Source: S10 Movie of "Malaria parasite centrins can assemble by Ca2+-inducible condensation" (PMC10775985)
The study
Centrins are small calcium-binding proteins found at centrosomes. The authors make centrins from the malaria parasite Plasmodium falciparum and from other species in bacteria, purify them, and test in vitro how they behave when calcium is added. They also study centrins in living parasites.

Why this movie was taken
It is one of three movies of centrins from distantly related single-celled eukaryotes. This one shows recombinant 6His-tagged centrin from the green alga Chlamydomonas reinhardtii (CrCen), 100 µM in 50 mM BisTris, pH 7.1, at 37°C, with CaCl2 added to 2 mM. There are no cells. It is a single greyscale panel of transmitted light with no fluorescent marker; grey levels reflect optical contrast, not protein amount. The caption calls the filmed objects protein droplets in solution. Frames are 1 s apart; the file has 4 frames, so about 3 s. The field is 10 x 10 µm. The delay between calcium addition and the first frame is not stated, and no clock or scale bar is visible in the frames seen.

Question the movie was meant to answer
How do the objects in a calcium-treated solution of this centrin look and behave over a few seconds?

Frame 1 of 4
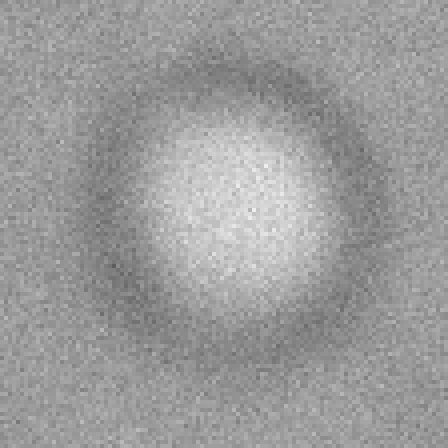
Centrin is a small protein with two lobes, each carrying a pair of calcium-binding EF-hands. In *Chlamydomonas* it builds fibres at the basal bodies, including those linking them to the nucleus, and these contract when calcium rises. In other work, calcium binding opens the lobes and exposes hydrophobic surfaces that grip partner proteins or other centrins. Here the partners and the cell are gone, leaving only purified, His-tagged CrCen and calcium. Reported affinities for CrCen are about 1 µM for the two N-lobe sites, 20 µM for a third and 3 mM for the fourth (PMC8622359), so at 2 mM three sites are probably full and the fourth only partly. The test is whether centrin alone gathers into a dense phase, and whether that phase behaves as a liquid.

A micrometre-scale body is already present: one compact, rounded object with a core about 4 µm wide inside a broad darker rim, standing apart from featureless surrounding solution. That fits a protein-rich droplet shaped by surface tension, whereas a fibre network or branched aggregate would look irregular. The outline is slightly uneven, but the soft, probably defocused edge prevents reading this as deformation or a recent merger. Its assembly was not filmed, and roundness alone cannot separate a liquid from a gel that has set; fusion, relaxation, wetting or flow would be stronger evidence.

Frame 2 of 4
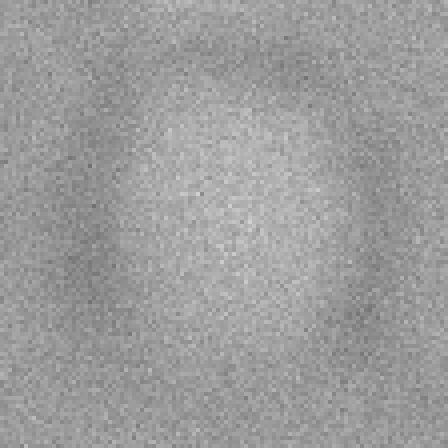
The CrCen droplet is probably wetting the glass, collapsing from a rounded body into a flatter, wider patch. Within one second its core loses more than half its contrast, as a thinning lens of protein would, while its outline grows by roughly half, from about 15 to 21 µm². The two flanks move apart from about 5.6 to 6.5 µm, and the body lengthens more along one axis than across it, from nearly round to about 1.3 times as long as wide. Spreading unevenly like this is what a liquid does when its edge advances faster over some parts of a surface than others. In the same paper's human centrin movie, bright compact droplets turn within a second into wider, paler and sometimes elongated patches while neighbouring droplets keep their contrast, so focus drift is not the cause there.

The droplet's centre moves less than about 0.15 µm. A free droplet this size should wander sideways by about half a micrometre in a second, so it is probably held on the surface. Movement out of focus remains possible, because no second object here fixes the focal plane, but simple defocus should broaden a round body evenly. Dissolution is least likely, since the outline grows and nothing known here removed calcium.

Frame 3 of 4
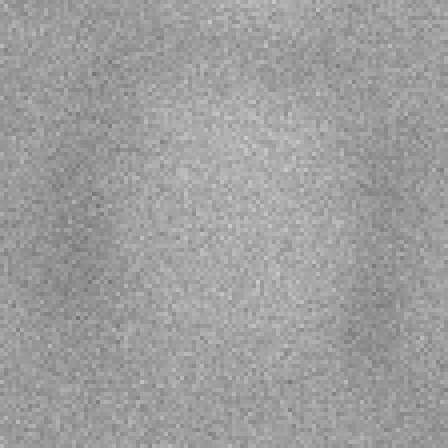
The CrCen patch keeps spreading, mainly along its long axis. Its outline grows again, to about 28 µm², and it lengthens from about 6 to 7.5 µm while the flanks separate only from 6.5 to 7.0 µm, so it is now about 1.5 times as long as wide. The core pales further, but less than in the first second, as expected if spreading slows when the droplet nears the contact angle the glass allows. The dark rim survives along both flanks and has largely vanished at the two ends. This one-sided loss is well above the noise and fits an edge that has advanced and thinned at the ends, although tilt or lens aberration could contribute.

The patch is still centred where it was, so it behaves as a body held to the surface rather than one sinking or drifting freely. Dissolution looks unlikely: released centrin, at about 20 kDa, would diffuse out of a region this small in well under a second, and the outline would shrink. Continued defocus is still possible, but does not readily explain growth along one axis.

A second pale signal is now clear at the field edge, just beyond one end of the patch. It could be a neighbouring droplet only partly in view, or an optical fringe around the spreading edge.

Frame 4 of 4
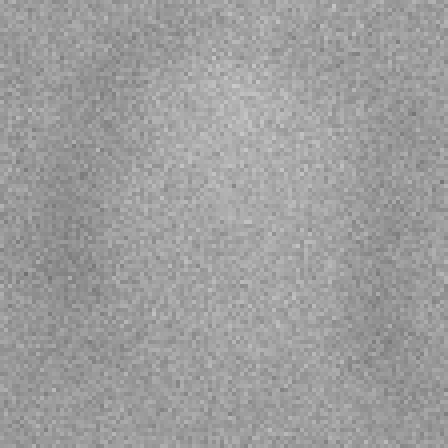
The CrCen patch almost stops widening, and its protein signal becomes lopsided. The flanks hold at about 7 µm and the outline stays near 30 µm², so spreading has probably slowed as contact with the glass approaches its resting state. Meanwhile the end nearest the pale signal at the field edge brightens and the opposite end dims by about a third. The brightest point now lies more than a micrometre from the old centre, and no dark rim separates that end from the edge signal. This change is far above the noise.

One explanation is that a neighbouring droplet at the edge has joined the patch and is adding protein at that end. Another is that a suspended droplet has drifted over it; in the same paper's *Trypanosoma* centrin movie, soft bright bodies pass across flattened droplets in just this way. Uneven thinning of the patch could also shift the bright part. No neck between two outlines is seen, so fusion is a guess.

Overall, these seconds show calcium-treated CrCen as a discrete body that broadens and lengthens in place, which suggests a liquid wetting glass. With no calcium-free control and no focus reference, the movie establishes neither calcium dependence nor, by itself, liquidity.

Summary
Centrin binds calcium through EF-hands. In other work, this exposes hydrophobic surfaces through which centrins can bind partners or each other. CrCen was filmed here with ample calcium and no cellular partners. At 0 s it had already formed one rounded, micrometre-scale body in otherwise featureless solution, so assembly was missed.

By 1 s the body had lost more than half its central contrast while its outline grew by about half and stretched along one axis. By 2 s the outline had about doubled, from roughly 15 to 28 µm², and the body was about 1.5 times as long as wide. From 2 to 3 s widening nearly stopped, with the flanks about 7 µm apart compared with 5.6 µm at the start. One end brightened as the other dimmed, next to a second pale signal that had appeared at the field edge.

The likeliest explanation is a liquid droplet landing on or wetting the glass and thinning as it spreads. The body stayed in place and lengthened along one axis, and human centrin droplets in the same paper change in the same way while their neighbours keep their contrast. Loss of focus is possible, because nothing else here marks the focal plane. Dissolution fits poorly, because the outline grows and freed centrin should disperse within a second.

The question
The movie answers this partly. Frame 1 shows calcium-treated CrCen as a compact, rounded body rather than visible fibres or a branched aggregate, which fits the caption's word "droplet". Frames 2–4 show the behaviour, namely rapid paling and broadening in place into an elongated patch, then slowing. That is best read as surface wetting, which would mean a liquid-like state, but it rests on one droplet and on resemblance to the other movies. No clear fusion or flow is seen. Without a calcium-free control, calcium dependence is not shown.

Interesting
1. The droplet spreads further along one axis than across it. The glass may be uneven in how strongly it holds centrin (moderately likely), or the droplet may be tilted or seen with aberration (less likely). In other condensates, very low surface tension lets droplets wet and spread over microscope slides (PMC10586374). Z-stacks with fixed reference beads, on bare and passivated glass, would separate wetting from defocus.

2. Spreading is fast in the first two seconds and then nearly stops. The droplet may have reached its resting contact angle, or it may be stiffening as it ages. Confidence is low, because only one droplet was followed for 3 s. Filming droplets that land at different times after calcium addition would test whether older ones spread less.

3. At 3 s one end brightens beside the signal at the field edge. A neighbour could have fused with the patch, or a suspended droplet could have drifted over it; the movie cannot choose. The change itself is well above the noise, but confidence in either cause is low. Wider-field confocal imaging of lightly labelled centrin would show whether the two bodies join, and bleaching part of the patch would test internal mobility.

